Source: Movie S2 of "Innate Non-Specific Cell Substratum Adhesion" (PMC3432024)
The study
The authors put Dictyostelium discoideum cells on cover slips under a microfluidic device with eight chambers, each with twice the flow rate of the one before, and test how the type of surface and small molecules in the buffer bear on cell-substratum adhesion.

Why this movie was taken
It is a high-magnification view of chamber 8, the one with the fastest flow (shear stress 6.5 Pa), with 50 mM glucose in the phosphate buffer; Movie S1 is the same without glucose. The cells are strain AX4 carrying a nuclear red fluorescent protein used for counting, which is not shown here. Imaging is DIC (transmitted light, grey, no fluorescent marker) with a 63× objective, one panel. Frames were taken every second, starting 30 s before the flow was switched on; the file has 61 frames, so about 1 min if none were dropped. No clock or scale bar is printed. The surface is not named in the caption; it is probably untreated glass.

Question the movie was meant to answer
What do individual cells, their shape and the surface around them look like before and after flow begins, in buffer with glucose?

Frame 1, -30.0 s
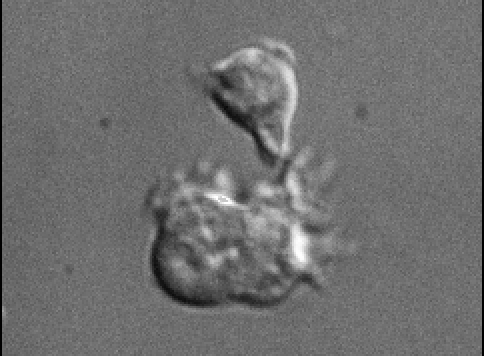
These are *Dictyostelium* amoebae resting on a cover slip in still buffer, about to be tested on how firmly they hold on. Each cell is a soft cortex of actin and myosin II around a vacuole-rich cytoplasm. Actin polymerisation pushes out pseudopods and filopodia, while myosin contracts the rear. From other work, these cells make no integrin-based focal adhesions like those of animal cells; they grip through short-lived, actin-rich contacts, membrane proteins such as SadA and the Sib family, talin, and probably non-specific attraction between membrane and surface. Adhesion must be strong enough for traction yet weak enough to release. The coming 6.5 Pa shear will pull against that grip, with 50 mM glucose testing whether a small solute changes it.

Before flow, the cells look active and attached. The upper cell is drawn into a teardrop, its narrow end reaching toward its neighbour; this could be a retracting tail or a cell–cell contact. The lower mass is probably two abutting cells, given the notch in its lower margin, with granular, vesicle-filled cytoplasm. Blurred projections along its upper and right borders are probably filopodia or ruffles lifted off the glass. DIC does not reveal the actual contact area, so adhesion strength cannot yet be judged.

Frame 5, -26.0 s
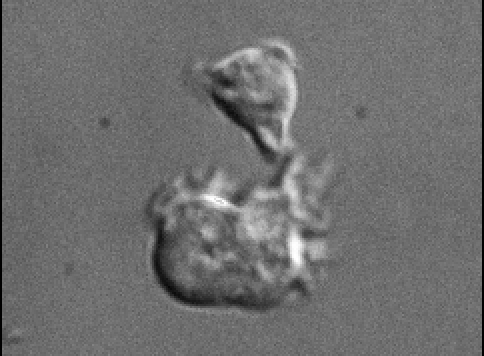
The cells keep remodelling their edges and contents while staying in place, as expected of amoebae that are attached but still exploring. In the lower mass, the granules and vacuoles rearrange from one second to the next, probably through motor-driven transport along microtubules plus cytoplasm being pushed about by cortical contraction. Its lower margin bulges gently outward so that the notch becomes shallower, and the pointed process at its lower right shortens, consistent with local actin disassembly or myosin II contraction pulling it in. A neighbouring projection becomes shorter and blunter. The shallower notch makes the two-cell reading less certain; one broad, lobed cell would also fit.

The upper cell keeps its teardrop shape, and its narrow end stays beside its neighbour's projections. That persistence fits a contact or an anchored tail, and argues against a tail in rapid retraction. A faint, thin protrusion at its left tip extends slightly, probably a small actin-driven ruffle.

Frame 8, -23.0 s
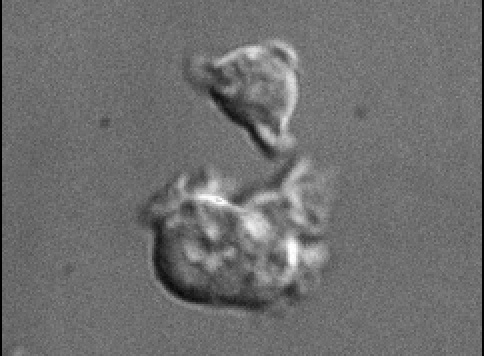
The upper cell is pushing out new front while holding its rear. The faint ruffle at its left tip swells over three seconds into a small rounded lobe. This is probably a pseudopod driven by Arp2/3-branched actin, although a pressure-driven bleb could look similar in DIC. At the opposite end, the narrow process rounds into a blunt knob and the gap to the neighbour's projections becomes clearer. That weakens the cell–cell contact reading: the cell keeps its shape without an obvious bridge, so this end is more probably held to the glass, though a thin tether could go unseen.

The lower mass stays in place as its lower margin evens out and the notch almost disappears. A smooth outline would suit one broad cell, but the mass covers about 2.4 times the area of the upper cell, which fits two abutting cells or one unusually large, perhaps multinucleate, one. Its upper-left fringe spreads slightly outward, while the projection facing the upper cell becomes a straighter spike, consistent with continued actin turnover. Vesicles and vacuoles keep rearranging inside.

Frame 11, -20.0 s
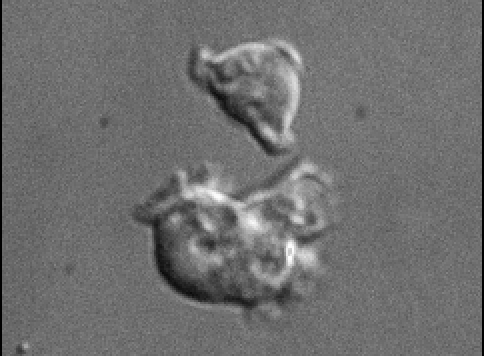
The amoebae are still remodelling their actin-rich margins in still buffer while their bodies stay in place. In the lower mass, the projection facing the upper cell changes gradually from a straight spike into a broader lobe with an arched rim. The earlier "spike" was therefore probably the edge of a thin sheet, such as a ruffle or pseudopod. A macropinocytic cup is also possible, since axenic strains like AX4 make many, but no closure is visible. The upper-left fringe draws out into a tapered point, and small protrusions lengthen beneath the lower right. Just inside that side, a rounded outline becomes distinct, probably a large vacuole, though a slight focus change may have sharpened it.

The upper cell's left lobe becomes firmer and turns upward at its tip. Its gradual shaping over several seconds favours an actin-driven pseudopod over a bleb, which usually inflates within about a second. The opposite end stays put, consistent with attachment there.

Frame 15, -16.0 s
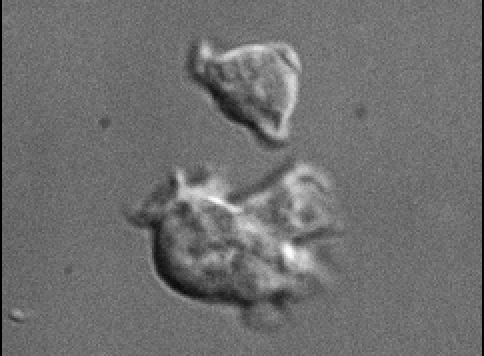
The lower mass keeps protruding: its upper-left process lengthens and a rounded, clear lobe enlarges beneath the lower right, probably a pseudopod or a bleb. A straight boundary now sets the right-hand lobe apart from the main body, which reopens the two-cell reading, although a fold or thin sheet would also fit.

The large rounded compartment inside the lower right fades. Its outline, crisp at -20 s, is broken by -18 s and by -16 s leaves only a pale band beside a dark spot. A contractile vacuole discharging water would look like this, and *Dictyostelium* does so repeatedly in dilute buffer, though extra solute such as 50 mM glucose should reduce the osmotic load. However, the whole mass loses some sharpness over the same seconds, so the compartment may only have slipped out of focus; no pore or expelled fluid is visible.

The upper cell's narrow end draws in slightly, its knob sharpening into a point. This end is therefore less firmly fixed than I suggested, probably yielding to myosin II contraction.

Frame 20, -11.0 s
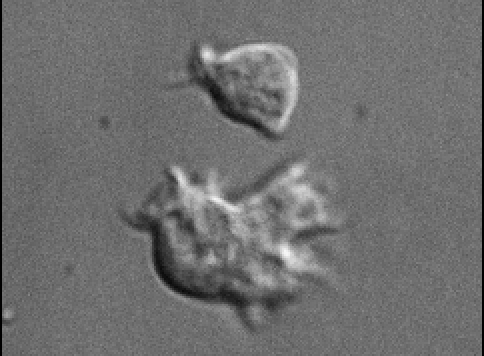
The upper cell now extends a filopodium while drawing in its opposite end, so the two ends are doing different jobs. From about -14 s a fine, straight process grows from beside its left lobe, reaching roughly a quarter of the body's length within three seconds. In *Dictyostelium*, such filopodia contain parallel actin bundles whose assembly needs VASP and myosin VII, with the formin dDia2 setting normal length (PMC8352590). They can probe and touch the surface, but whether this one adheres is not visible. The narrow end shortens and blunts, supporting contraction there rather than a fixed anchor, and making the left end the probable front.

In the lower mass, a smaller rounded outline is visible again at -14 to -13 s where the large compartment had faded, then loses its edge once more. Coming back so soon fits a vacuole moving through focus or changing shape better than a completed discharge. The clear lobe beneath the lower right shrinks to a tapered stub; either a pseudopod withdrawing or a bleb being pulled back by new cortex would fit. The arched rim facing the upper cell collapses to a point, more like a ruffle folding than a completed macropinocytic cup. The straight internal boundary blurs into granular cytoplasm, weakening the two-cell reading again.

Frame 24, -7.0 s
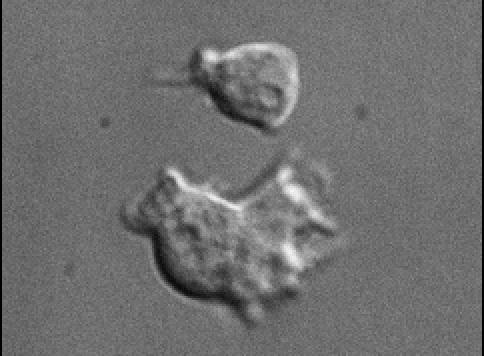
The upper cell keeps extending its probable front and pulling in its rear. Its filopodium advances steadily from about a quarter to nearly half of the body's length; the gradual growth fits actin adding on at the tip. The opposite corner shortens and rounds, consistent with cortical contraction, while the front lobe becomes a compact knob. Near the rear, a rounded outline becomes clear by -8 s and is still there at -7 s. This is probably a contractile vacuole filling, which would mean 50 mM glucose has not stopped water pumping, but an endosome or a vacuole moving into focus would look similar.

The lower mass absorbs a small projection on its margin facing the upper cell, leaving smooth edges that meet at a notch between two protruding corners. Cortical tension between corners held to the glass could produce this. Its right-hand lobe flattens into a ridge with a faint, thin veil beyond it, probably a ruffle, and its left process broadens. Both bodies stay in place.

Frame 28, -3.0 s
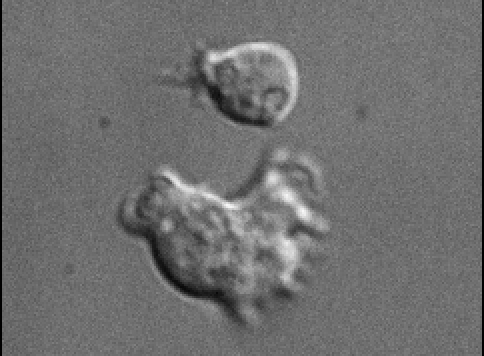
The lower mass begins to shift as a body toward its left process. From about -5 to -3 s its left margin moves out and its right-hand ridge draws in, each by roughly a twentieth of the mass's width, while the upper cell's body stays put, so this is not the stage moving. Front spreading with rear contraction would explain it; an early, weak flow is possible, but the upper cell shows no matching push. The faint veil on the right withdraws, while the corner facing the upper cell develops a clearer curved rim, probably a ruffle curling up or an early macropinocytic cup; no closure is visible. The left process swells into a rounded lobe.

The upper cell changes its front from one long probe to a cluster of short ones. Its filopodium stops advancing and becomes slightly shorter and fainter, while the compact knob at its base shrinks into a fringe of fine projections by -4 to -3 s. Actin is probably being redistributed from the knob into several small protrusions, although tilting out of focus could also dim the filopodium. The rear corner rounds further, as continued cortical contraction would produce. The rounded vacuole near it persists without discharging, so it still cannot be confirmed as a contractile vacuole. A second rounded outline appears near the front.

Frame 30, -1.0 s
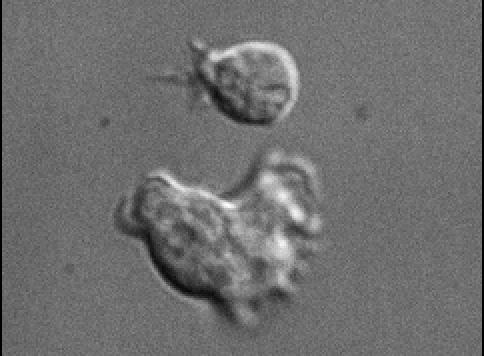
The lower mass keeps shifting toward its left process: granular cytoplasm advances into the process, and the right-hand ridge follows by about another 3% of the mass's width in two seconds. Rear contraction pushing cytoplasm into a spreading front would explain both, although the first weak push of flow cannot be excluded. The upper cell's body stays put, arguing against stage drift. A dark internal boundary runs down from the notch again, reopening the two-cell reading.

The upper cell's rounded compartment near the rear flattens: its outline is less distinct at -2 s, and by -1 s a dark line lies above a pale, lens-shaped interior. A contractile vacuole starting to empty could do this, but the pale interior has not disappeared, so deformation of the vacuole, perhaps as the rear contracts, fits at least as well. The filopodium is clearer and slightly longer again, making its earlier dimming more probably a tilt out of focus than disassembly. Beside it, a small projection lengthens, as local actin assembly would produce.

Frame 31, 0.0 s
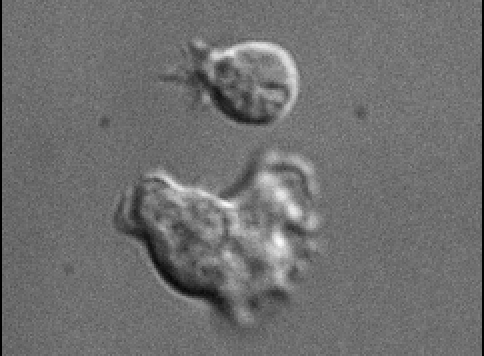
Neither amoeba yet shows a clear mechanical response at the nominal start of flow. The upper cell keeps its outline and position, and the lower mass continues its slow shift toward the left process at about 1% of its width per second, with no jump or stretch. No set of protrusions is swept in a common direction. Either shear has not built up in the chamber, or the cells' grip and stiff cortex are resisting it so far; one frame cannot separate these.

The upper cell's filopodium shortens from its tip while short projections beside it stay splayed. Actin bundle disassembly or retrograde flow could pull it in, though tilting out of focus remains possible. The flattened compartment near the rear keeps its pale interior, so nothing shows that it has discharged.

In the lower mass, the left process keeps a thin, clear margin outside the granular cytoplasm, probably an actin-rich sheet that excludes organelles. The dark line below the notch now curves around a rounded compartment, possibly a vacuole or the nucleus, so my reading of it as a cell–cell boundary is weaker.

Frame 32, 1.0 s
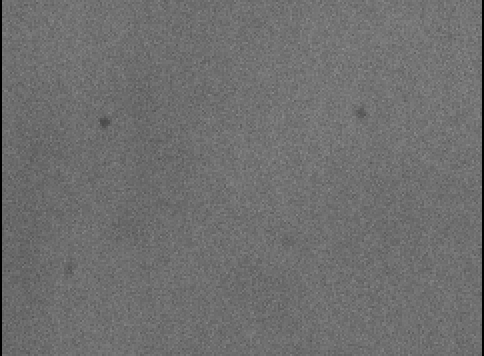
Flow has most probably stripped both amoebae from the surface within a single one-second interval. At 0 s the upper cell and the lower mass were in place with their protrusions intact; now neither is visible, and not even a blurred halo remains, which argues against loss of focus. A stage jump cannot be strictly excluded, because the fixed specks recur at the same spacing in the glucose-free movie and so lie in the optics, but its coincidence with the start of flow would be odd. Drag on the bodies has exceeded the grip of their contacts, and once some bonds failed, the remaining ones probably took more load and gave way together, perhaps peeling from the upstream edge. This is too fast for much cytoskeletal reinforcement. The peeling itself and its direction fall between frames.

No obvious membrane tether or cell fragment remains, so the membrane–surface bond probably failed rather than the cell body. A faint smudge under the lower mass's former right side looks like the specks, so it is more probably another optical mark than residue.

Shear had therefore probably not built up at 0 s, rather than being resisted. Both cells of the glucose-free movie are still attached at this time. That fits the report that simple sugars in the buffer weaken adhesion (PMC4172474), though so few cells cannot prove it.

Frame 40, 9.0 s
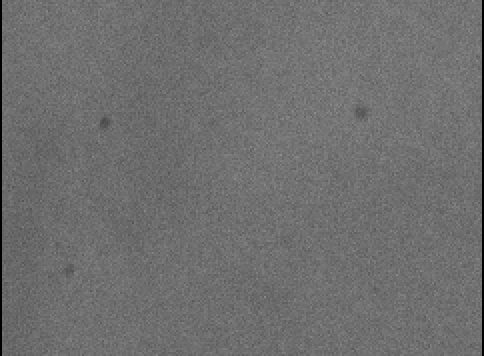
The glass stays bare under flow. Neither amoeba returns and no new cell settles, as expected: once contacts are lost, a floating cell has no time to rebuild them. At the viscosity of water, 6.5 Pa means a shear rate of about 6,500 per second, so fluid a few micrometres above the surface moves at tens of millimetres per second and would carry a cell across this view in milliseconds.

At 4 s only, a faint elongated streak appears, shaded on opposite sides like a solid body in DIC. It is probably a cell or fragment released upstream and blurred by its motion, which would mean some detachment elsewhere came later than here; a passing particle would look similar. The streak covers under a fifth of the view's width, so either the exposure was very short or the body was moving more slowly than free fluid, perhaps close to the surface. Its long axis suggests the line of flow, but not its direction.

The faint smudge keeps its place and strength throughout, like a fixed optical mark, and gives no evidence of material left by the cell.

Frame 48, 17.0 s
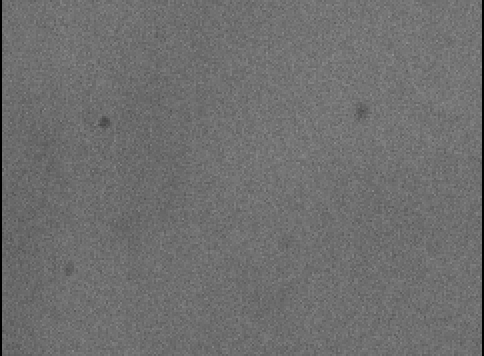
The system has not visibly changed: the surface stays free of amoebae from 9 to 17 s, with no cell resettling, crawling in or caught passing. This fits complete release in the first second, with no attached cell left here to rebuild contacts or reinforce its cortex. It does not show that detachment upstream has ended, because a released cell would cross this view in milliseconds and sampling once per second would miss most of them.

The faint smudge where the lower mass's right side had been neither fades nor moves, as expected of a fixed mark in the optics. Membrane or adhesion material could still have stayed on the glass unseen, because DIC cannot reveal a molecularly thin residue.

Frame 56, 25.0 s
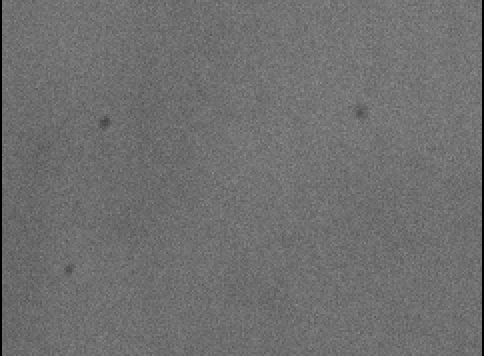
The surface has not visibly changed from 17 to 25 s: it stays free of amoebae, with no cell resettling, crawling in or caught passing. Detachment of these cells is therefore lasting under sustained flow. In still buffer a loosened amoeba could touch down again and form new actin-rich contacts, but here a released cell is probably carried off before its membrane can bind again. Nothing on the glass spreads, smears or moves downstream, so no remnant of the cells can be recognised.

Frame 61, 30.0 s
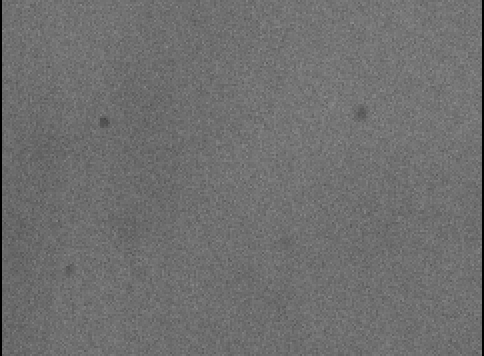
The surface stays free of amoebae to the end of the recording, with no cell resettling, crawling in or caught passing. Release was therefore complete here within the first second and was not reversed in about half a minute of flow.

Across the movie, both cell bodies in glucose buffer kept remodelling actin-rich protrusions until flow began, and the lower mass was still shifting slowly when it was lost. Both let go before any rounding or slow peeling was caught. That fits a weak, rapidly failing grip rather than a tearing membrane. Active, protruding cells can thus still be poorly anchored, since shape in DIC does not report bond strength.

The glucose-free movie contrasts with this: of its two cells, one stays until about 18 s after the nominal start and the other to the end at about 40 s. That agrees with reports that simple sugars in the buffer weaken adhesion, and that van der Waals attraction by surface glycoproteins may supply much of the grip (PMC4172474). Two bodies against two cells cannot establish the effect; counts from many cells are needed.

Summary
*Dictyostelium* amoebae hold to a surface through short-lived, actin-rich contacts, known from other work to be weak enough for quick release during crawling. From -30 to 0 s, in nominally still glucose buffer, an upper cell and a lower mass remodelled their edges. The mass covers about 2.4 to 2.8 times the area of the upper cell, so it is two abutting cells or one unusually large one. The upper cell made a lobe at its left end (-23 s), grew a filopodium there from about -14 s, and drew in its narrow opposite end, so it changed from a teardrop to a rounder body by -3 s. Actin assembly at the front and myosin II contraction at the rear would explain this. The lower mass extended and withdrew lobes and ruffles, and from about -5 s shifted slowly toward its left process. At 0 s neither body had clearly responded to flow. By 1 s both were gone, most simply because drag exceeded their grip. No amoeba reattached by 30 s, as expected if fast flow carries released cells away before new contacts form.

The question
The movie answers the question partly. It clearly shows active, irregularly shaped cells before flow (-30 to 0 s), and a surface without amoebae afterwards (1 to 30 s). It does not show how shape changes under load: the release falls between 0 and 1 s, so stretching, peeling and its direction are unseen. DIC does not show the contact area or a molecularly thin residue. The fixed specks recur at the same spacing in Movie S1 and so lie in the optics; the faint smudge is probably another such mark.

In Movie S1, without glucose, one of two cells let go between 18 and 19 s after the nominal start and the other stayed to about 40 s. The contrast agrees with other work reporting that simple sugars in the buffer reduce adhesion (PMC4172474), but so few cells cannot establish it, and the moment at which shear built up is not recorded in either movie.

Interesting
The upper cell pulled in its narrow end and rounded before flow (-16 to -3 s), while its projected area hardly changed. I am confident of the shape change, but not that its contact area shrank, which could have made it easier to detach. Interference reflection microscopy during the same protocol, across many cells, would relate contact area to release.

The lower mass shifted by about 5% of its width from -5 to 0 s while the upper cell's body stayed put. I am confident of the movement but not its cause. Active crawling fits, but the shift lies along the axis of the streak seen at 4 s, and cells in Movie S1 shift to the same side after the nominal start, so an early weak flow is possible. Tracer beads imaged at high speed would time the onset of shear.

A rounded compartment near the upper cell's rear, clear from -8 s, flattened by -1 s but kept a pale interior; one in the lower mass faded by -16 s and a smaller outline was visible there again at -14 s. Neither shows a completed discharge, so whether contractile vacuoles still cycle in 50 mM glucose remains open. In water, single vacuoles in AX4 cells persist for about two minutes in DIC (PMC7262877). A marker such as dajumin-GFP, followed over a range of glucose concentrations, would test this.

